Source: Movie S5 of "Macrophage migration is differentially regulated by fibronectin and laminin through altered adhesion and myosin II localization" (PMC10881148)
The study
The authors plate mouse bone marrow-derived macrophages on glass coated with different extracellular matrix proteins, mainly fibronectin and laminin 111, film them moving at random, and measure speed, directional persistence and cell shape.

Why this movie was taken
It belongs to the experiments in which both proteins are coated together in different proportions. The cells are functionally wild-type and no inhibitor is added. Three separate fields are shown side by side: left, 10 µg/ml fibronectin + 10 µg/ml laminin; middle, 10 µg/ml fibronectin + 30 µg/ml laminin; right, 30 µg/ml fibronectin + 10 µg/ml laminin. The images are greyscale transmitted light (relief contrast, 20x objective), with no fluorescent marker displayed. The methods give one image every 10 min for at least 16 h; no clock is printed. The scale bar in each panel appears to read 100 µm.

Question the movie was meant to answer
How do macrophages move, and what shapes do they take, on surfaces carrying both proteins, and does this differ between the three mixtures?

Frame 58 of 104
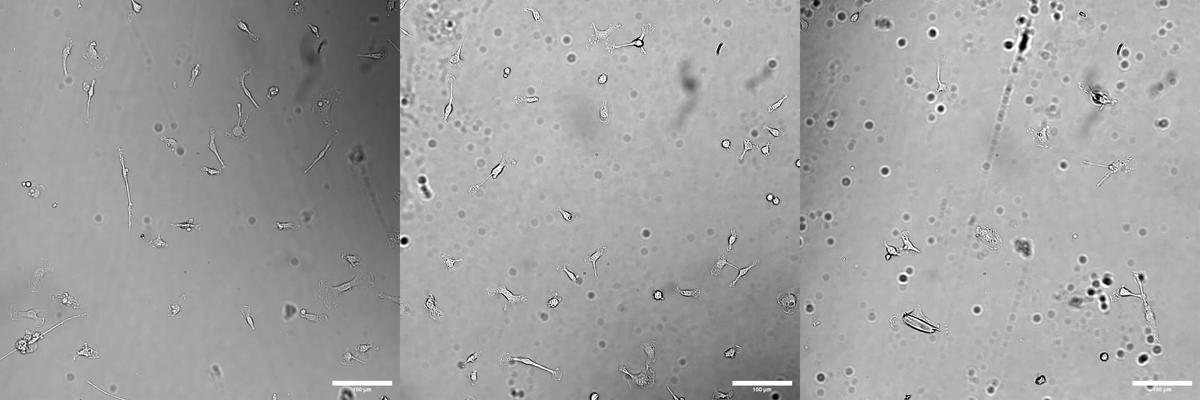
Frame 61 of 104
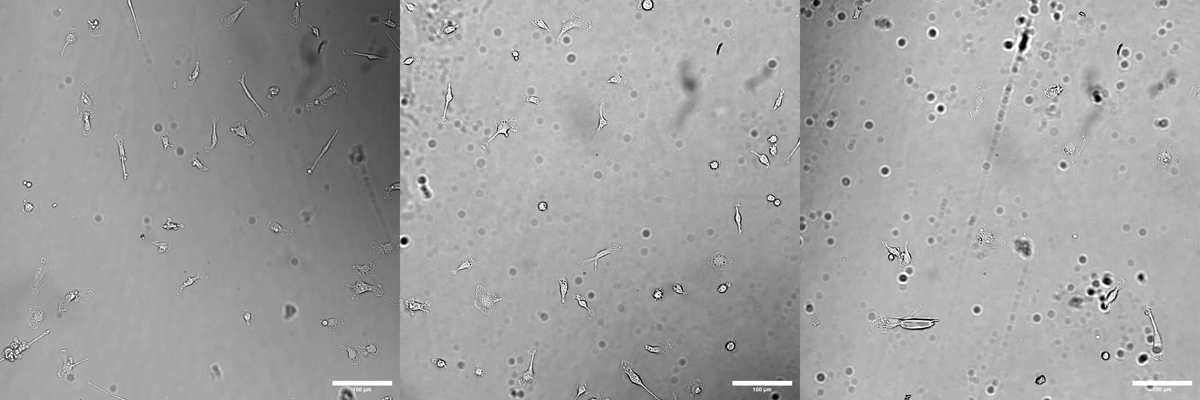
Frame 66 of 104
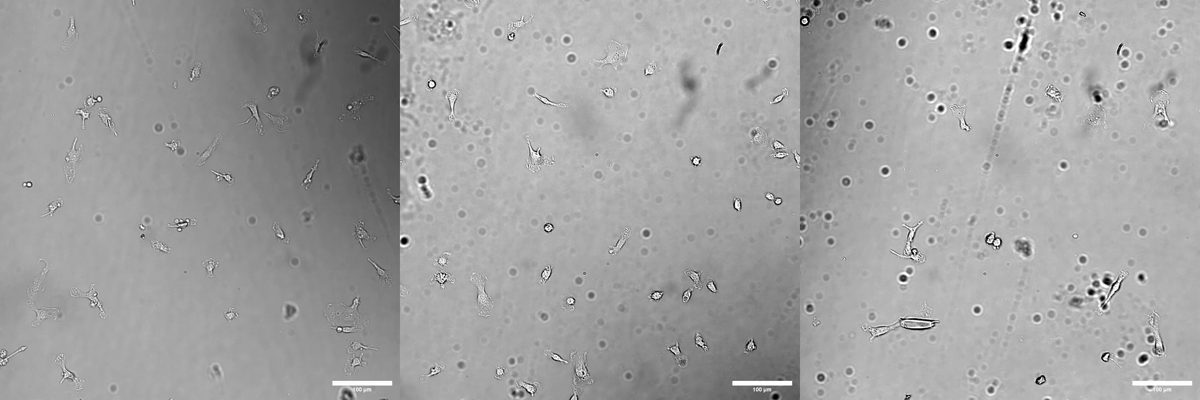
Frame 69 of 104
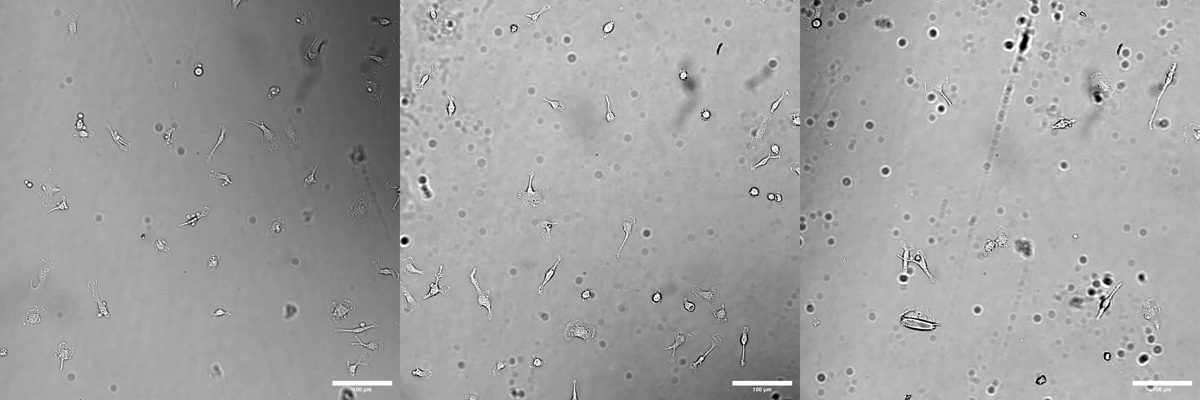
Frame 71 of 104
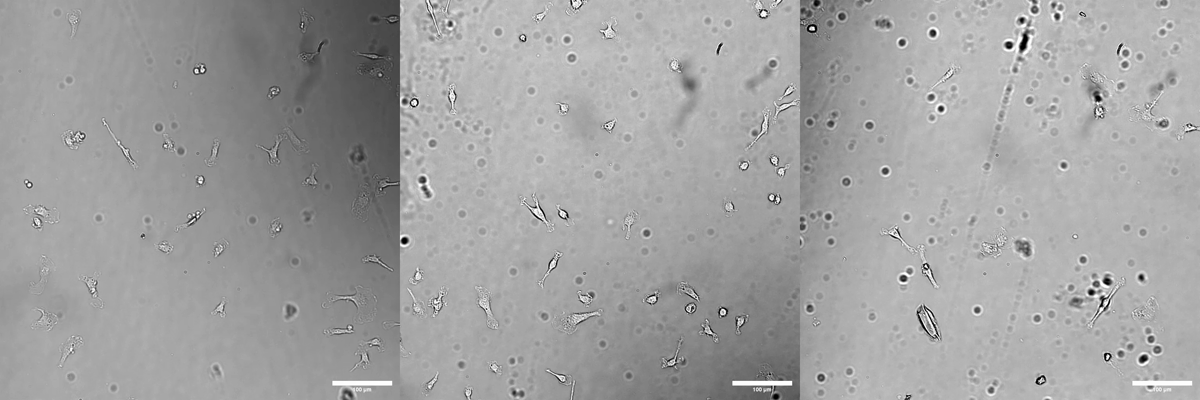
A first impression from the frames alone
A macrophage turns and hauls a fragment about 65-70 µm long, after holding it for hours without effect. In the frames, the fragment keeps almost the same angle for about 8 h of contact. It swings flat in one step (58 to 59), stands nearly upright by 71-77, swings back (79 and 89-92), wobbles again (95-98), then shifts tens of micrometres by 100-101. Neighbouring debris stays put, so flow or stage drift does not explain it. Inference: the cell moves from passive holding to cyclic force generation on a target too big to engulf, possibly after working the fragment free of the glass. Frustrated phagocytosis is known, but a long lag followed by reversible turning by apparently one cell is unusual.

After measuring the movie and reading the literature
Macrophage turns and carries a 66-µm debris fragment
A piece of debris about 66 µm long lies still until a macrophage touches it, is nudged a little within half an hour, and after about eight hours is swung back and forth and moved with a macrophage spread along it, most simply a cell carrying a load it cannot swallow.

The cause is untested: this field has no label and no inhibitor, so force, motor and adhesion to the glass cannot be measured. All that follows rests on one fragment.

The fragment, about 66 µm long, is still before contact: 40-41° over frames 1-5, with field drift at most 1.7 px. A macrophage process reaches it at frames 5-6, and by frame 9 it has turned 12°; it turns another 14° at 35-37. So eight hours of holding without effect is wrong. The later events are real: a 30° swing at 58-59, about 80° between 67 and 77, irregular reversals between 80° and 14°, then a shift of about 27 µm at 98-101. Exact duplicates every fifteenth frame, in all panels, do not affect this.

I then tested whether cell position goes with turning. With a cell process or body off one end, 0 of 23 steps turned 10° or more; in other positions, 10 of 67 did. Before frame 67, more cell area off the ends went with smaller turns (Spearman -0.58, n = 55). Three things count against making too much of this. The states were scored by eye after the angles were known and come from four episodes. After frame 67 the measure shows no significant relation and is contaminated. And before frame 67 only 2 of 32 non-tethered steps turned 10° or more, against 8 of 35 afterwards, so position alone does not explain the change; fuller wrapping or loosening from the glass may have contributed.

The simplest reading, about 70%, is a macrophage partly wrapped around an object it cannot swallow, which turns and moves with it. From frame 71 a single cell outline runs along the fragment. How many cells took part at 61-68 cannot be settled.

A similar event occurs in 1 of 5 other movies: in S3 a particle of about 16 µm is still until a macrophage climbs on and turns it both ways, in 30 µM blebbistatin. In S6 a fragment covered for about 1 h did not visibly turn, which goes against the reading but is brief.

The paper does not mention it in the passages read, Figure 6 or Supplemental Figures 3 and 4; Figure 6C does suggest that macrophages strip fibronectin. The nearest paper opened shows macrophages grabbing, moving and bending long nanowires; asbestos fibres held for hours, large loads on amoebae and tethers failing to shift bound bacteria are also known. What is left is a bulky load followed for 16 h: a clear example of a known kind.

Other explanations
1. A change of state (fragment loosened, or the cell switching from holding to active force) rather than cell position alone: about 18%. For: turns of 10° or more rise from 2 of 32 to 8 of 35 non-tethered steps across frame 67. Against: turning began soon after contact, no regular period. It may act together with the best explanation.
2. A second cell or a tug between two cells drove frames 58-71: about 10%. For: two separate cell areas at 63-68. Against: one coated outline from 71 on, neighbouring cell visibly apart at 80-90, yet turning continues.
3. Flow, stage drift, refocusing or duplicate frames: under 2%. Against: drift at most 1.7 px, still before contact, duplicates in all panels cannot create turns.
4. Myosin II as the essential motor: untested here. The S3 particle turned in blebbistatin, but it is about four times shorter, n = 1, and residual activity is possible.

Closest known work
Nearest: PMC12998087 (opened by passages): rat alveolar macrophages on a fibronectin-coated dish bent and took in a 139-µm silver nanowire; with another variant they 'constantly grabbed and moved nanowires but did not internalize them completely'. Same: macrophages moving objects longer than themselves. Differs, and what is left as new: a bulky fragment rather than a thin wire, with its angle followed for 16 h.
PMC6549298 (opened by passages): two macrophages held an asbestos fibre's ends for about 10 h before one pulled it away. Same: long hold, then displacement. Differs: two cells, thin fibre.
PMC6364505 (opened by passages): single Dictyostelium cells move objects up to five times their size. Differs: amoeba.
PMC3791455 (opened by passages): filopodia alone do not displace bound E. coli; a lamellipodium underneath does. Same: tethers alone fail. Differs: bacteria, minutes.
PMC13248798 (title and opening only): adherent cells assembling microgels.

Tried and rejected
Drift, refocusing and duplicate frames. Segmentation alone, biased by attached cell material. Template centroids and path lengths before frame 58, shifted by template switching. Automatic angles for the S3 particle after contact. Static dark spheres as proof of no flow. A regular turning cycle. The automatic off-end area after frame 67, contaminated by the displaced fragment; also, it reads about 270 px before any contact, so it has a high floor.

